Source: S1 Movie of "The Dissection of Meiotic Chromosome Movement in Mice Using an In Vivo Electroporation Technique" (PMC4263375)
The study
The authors inject plasmid DNA into the testes of live mice, apply electric pulses so that germ cells express fluorescent proteins, and about 24 h later film the isolated spermatocytes to study the nucleus during meiotic prophase I.

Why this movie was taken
It shows a wild-type spermatocyte (20 dpp in the caption, 21 dpp in the matching figure legend), assigned to pachytene stage, in medium without drug; it is the untreated partner of a movie made with the microtubule-destabilizing drug nocodazole. Green is GFP-TRF1 (telomeres, seen as foci) together with GFP-SCP3 (chromosome axes, seen as lines), both in the same colour. Blue is Hoechst (DNA); the intensely stained regions are pericentromeric heterochromatin. Dishes were coated with Cell-Tak to keep the cells from moving. Single panel, DeltaVision microscope, 33°C; stacks of 7–12 sections 1 µm apart, every 30 s for 3.5 min (8 frames). It is not stated how the stacks are displayed. No clock or scale bar is printed.

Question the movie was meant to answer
How do telomeres, chromosome axes and heterochromatin behave over time in a live, untreated spermatocyte nucleus?

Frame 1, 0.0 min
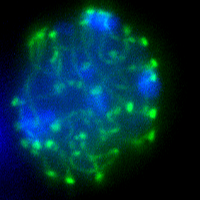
This is the nucleus of a wild-type mouse spermatocyte at pachytene, when homologous chromosomes are normally fully synapsed along their SCP3-containing axes. From other work, each telomere is anchored to the inner nuclear membrane and coupled through SUN1 and KASH5 to cytoplasmic dynein on microtubules, so motors outside the nucleus can pull chromosome ends along the envelope and drag the axes behind them. Such movements are thought to help homologs pair and to resolve entanglements. Mouse chromosomes are telocentric, so one end of each lies beside pericentromeric heterochromatin, and these regions cluster into chromocenters. The series asks how all three structures move with microtubules intact, the baseline for the nocodazole comparison.

At this moment the telomeres are spread around much of the nuclear periphery rather than gathered in one bouquet, as expected after zygotene. Foci that appear internal probably sit on the envelope above or below, if the stack is projected. Several axes run inward from peripheral foci, consistent with tethered ends. Large chromocenters lie against the envelope, several with telomere foci at their edges, probably the centromeric ends of several bivalents. Only later frames can show whether these attachments are being pulled.

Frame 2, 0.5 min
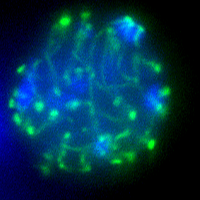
The chromosome ends and their heterochromatin have been carried around the nuclear periphery together, which looks like a turn of much of the nucleus rather than independent excursions of single telomeres. Three large peripheral chromocenters are all displaced clockwise, and the right-hand one appears to keep its two TRF1 foci, as if telomeres and pericentromeric heterochromatin travel as one unit. If I have matched structures correctly across this 30 s gap, the turn is roughly 15–30°. It is not purely planar: internal foci and axes have rearranged, and a chromocenter with several foci now appears in the lower nucleus, perhaps tilted into view.

Dynein pulling through the SUN1–KASH5 linkage probably drives this. When many tethered ends are pulled around the envelope in the same sense, the envelope and chromatin could turn together, dragging axes along. The coating makes rolling of the whole cell less likely, but without a cytoplasmic marker the frames cannot exclude it, and microtubule dependence needs the nocodazole comparison.

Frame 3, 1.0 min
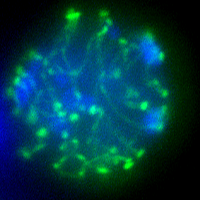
The nucleus keeps turning in the same sense, so the drive behind the first turn has persisted through this second 30 s interval. The upper-right and right chromocenters, and the TRF1-marked end between them, move about 20° clockwise along the envelope while keeping similar spacing. The bright uppermost telomere shifts less, with its SCP3 axis trailing behind, and the left chromocenter barely advances, so the turn is not a uniform in-plane rotation.

A group of apparently internal TRF1 foci left of centre shifts rightward together by about a tenth of the nuclear diameter. This suggests they lie on the upper or lower envelope and that the turning axis is tilted. The lower chromocenter has disappeared from its place, perhaps carried out of the imaged depth, which supports the earlier tilt idea.

Sustained, shared motion fits many dynein-pulled ends dragging the envelope and chromatin together, with some local slippage or independent movement. Rolling of the whole cell could still look similar.

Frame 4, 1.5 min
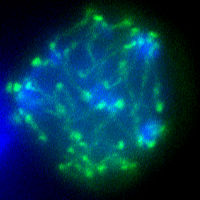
The nucleus is still turning, and its tilted component now dominates. Three TRF1 foci and the heterochromatin between them, in the middle of the nucleus, travel together toward the right side by roughly a sixth of the nuclear diameter, faster than in the last interval. They keep nearly the same spacing, and the foremost still trails an SCP3 axis. This coherence supports the earlier idea that they lie on the upper or lower envelope and are carried with it.

The rim moves unevenly. Telomeres at the top advance clockwise by perhaps 15–20°, the right chromocenter and the TRF1-marked end above it by only about 10°, and the upper-right chromocenter hardly at all. Several foci and a short axis segment now crowd that chromocenter, probably because neighbours caught up with it, although a different chromocenter rotating into its place is possible at this sampling.

Uneven motor pulling could let ends slip past one another, but a tilted rotation explains some of the difference. Whole-cell rolling remains possible.

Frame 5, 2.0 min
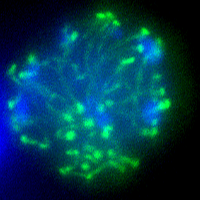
The nucleus changes course: the clockwise turn is no longer shared by the whole rim, and the motion is now mainly a tilt that carries mid-nuclear chromosome ends toward the lower side. If my matching is right, the central heterochromatin, which had been moving right, travels downward and slightly left by about a tenth of the nuclear diameter, and its TRF1 foci by nearer a sixth. The short SCP3 segment beside the upper-right chromocenter also shifts downward, away from it.

The rim goes the other way on both sides. The upper-left chromocenter still advances about 20° clockwise, whereas the right one sits about 20° higher, a reversal unless another has replaced it; the upper-right one between them barely moves. Sides moving up while the middle moves down is what a tilt would give if these rim chromocenters lie on the opposite face from the central group. Nearer the left edge I cannot tell which of two chromocenters is the earlier one.

Telomeres now crowd the lower half, but tilting alone could bring them together in view, so this is not evidence of a bouquet. A shift in the balance of dynein pulls on different ends would redirect the envelope this way. In cultured testis tubules, too, pachytene nuclei turn back and forth rather than steadily in one direction (PMC6096571). The change of direction argues against steady passive drift, though irregular whole-cell rolling remains possible.

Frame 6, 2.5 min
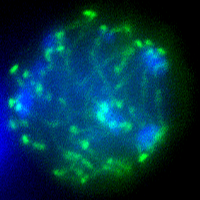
The nucleus is now moving unevenly, with the right rim carried clockwise again while much of the left lags. If matched correctly, the right chromocenter slides along the envelope by about 20° with TRF1-marked ends at its edge, but the upper-right one advances only about 10°, so the gap between them widens. A telomere pair at the lower left hardly moves, and the upper-left chromocenter appears to shift the opposite way.

The central heterochromatin moves slightly rightward, and several bright foci now border it. Neighbouring ends may have slid toward it, or tilting may have brought them into line. The lower telomere crowd thins and blurs, supporting the view that it was not a bouquet. The SCP3 segment near the upper right now extends as a longer axis toward peripheral foci, probably by tilting into view.

Such unequal displacement rules out a rigid turn in the image plane, but not a tilted turn of a nearly rigid nucleus. Points nearer the middle and the rim then shift by different amounts in view, and the widening gap between the two right-hand chromocenters needs little true separation if both lie on the same face. Local dynein pulls that slide ends past each other may add to this, but the frames do not require them, and mismatched structures could exaggerate the differences.

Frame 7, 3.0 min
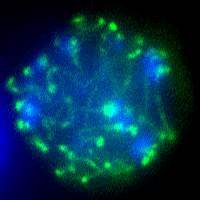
The nucleus moves less than before and most of it together: a weak clockwise turn now includes the upper left, while a small tilt or shift carries left and mid-nuclear chromosome ends rightward. The upper-left chromocenter reverses its earlier shift and moves about a tenth of the nuclear diameter, its TRF1 focus and a short SCP3 axis apparently travelling with it. A lone focus below the central heterochromatin moves nearly as far, and the central heterochromatin about two-thirds of that distance.

On the right, the lower chromocenter slides about 10° with telomeres along its outer edge, while the upper one hardly moves, so their gap widens again. This could be ends slipping relative to one another, but tilt of a nearly rigid nucleus would give a similar change in view, so it does not decide between them. The left chromocenter shifts inward and slightly downward, against the clockwise turn but compatible with tilt.

Two TRF1 foci beside the central heterochromatin now appear as one bright spot, through either true approach or overlap in view. The upper-left reversal fits a changing balance of dynein pulls on the envelope, though irregular cell rolling or drift could contribute.

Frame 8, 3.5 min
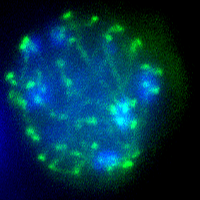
Most of the nucleus now shifts as a body toward its upper-left side, while the right side goes on turning clockwise and its lower flank draws in. Telomeres along the bottom, the lower left and the top, and the nearer upper-left chromocenter, mostly move the same way by 5–10% of the nuclear diameter, so there is little turning there. If matched correctly, the lower-right chromocenter instead sweeps about 30–35° along the envelope to the bottom, among the fastest moves seen here, and the upper-right one goes about 15–20°. TRF1 foci that lay on the lower one's outer edge travel only about half as far and now seem to trail it, so telomeres and heterochromatin do not keep strictly in step unless another chromocenter has replaced it. The left chromocenter moves up and inward.

The lower-right flank retreats by nearly a fifth of the nuclear diameter toward the central heterochromatin, which barely moves, while the upper-left flank moves outward by about a tenth. The nucleus may have been displaced and deformed by unequal pulls, though tilt or drift of the cell could look similar. The bright spot beside the central heterochromatin resolves into separate foci, favouring overlap over lasting fusion.

Over 3.5 min, telomeres, axes and heterochromatin remain mobile, mostly moving together but at changing speeds and in changing directions. This fits fluctuating dynein pulls, but these frames alone neither exclude whole-cell rolling nor test for microtubules.

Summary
In a pachytene spermatocyte, telomeres are anchored in the nuclear envelope. In other work, SUN1–KASH5 links them to dynein on cytoplasmic microtubules, so pulling from outside moves chromosome ends, with axes and pericentromeric heterochromatin in tow. At 0.0 min, TRF1 foci are spread around the envelope and large chromocenters lie against it. From 0.0 to 1.0 min, much of the nucleus turns clockwise, by roughly 20° per 30 s. At 1.5 min, a tilted component carries mid-nuclear telomeres and heterochromatin rightward together. At 2.0 min the motion changes course: the middle moves down, the upper left continues clockwise and part of the right rim appears to reverse. From 2.5 to 3.0 min a weaker clockwise turn resumes unevenly. At 3.5 min most of the nucleus shifts toward its upper-left side, while one chromocenter on the right sweeps about 30–35° and the lower-right flank draws in. If matched correctly, two rim chromocenters each travel roughly 70–90° overall. Fluctuating dynein pulls probably explain this pattern, though rolling or drift of the whole cell may contribute.

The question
Largely, for one cell. All three structures stay mobile throughout. Telomeres move mainly along the envelope, chromocenters often travel with TRF1 foci at their edges (0.0–1.0 and 2.5–3.0 min), and axes follow the ends, sometimes trailing from them (1.0–1.5 min). The motion is largely collective, and its speed and direction change over time (2.0–3.5 min). Axes are the least certain, because they are faint and tilt in and out of view. Sampling every 30 s makes matching insecure, and depth is unresolved. In the companion nocodazole movie, sampled at the same interval, chromocenters and axes largely keep their arrangement and match better from frame to frame, which supports microtubule dependence with one cell on each side. Nuclear and cell rotation cannot be separated here. In the companion GFP-γ-tubulin movie of another cell, the microtubule-organizing centre holds nearly the same place for most of the series while heterochromatin circulates, so the nucleus there probably turns inside a cell that does not roll.

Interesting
1. Two right-side chromocenters change spacing in view, from about 65° apart at 0.0 min to 80° at 1.5 min, 55° at 2.0 min and 85° at 3.5 min. Attached ends may slide within the envelope, but if both lie on the same face of a roughly spherical nucleus, their true separation stays about 50–70° and tilt explains most of the change. Low confidence in sliding. Fast three-dimensional tracking with a lamin or nuclear-pore marker would test this.

2. The central heterochromatin, followed from 1.0 min, has about three bright TRF1 foci beside it at 1.0–1.5 min and four to five at 2.5 and 3.5 min. Moving ends may meet and join a chromocenter, which could bring nonhomologous centromeres together. Low confidence, since the counts are small and change with tilt and overlap. Centromere labelling and longer three-dimensional tracking would show whether the contacts last.

3. At 3.5 min the lower-right flank sits nearly a fifth of the nuclear diameter further in, while the upper-left flank moves out by about a tenth, suggesting that pulling displaces and locally deforms the nucleus. Low confidence, from one frame. Envelope and microtubule markers, with dynein inhibition or SUN1 loss, would test whether dents coincide with moving telomeres.

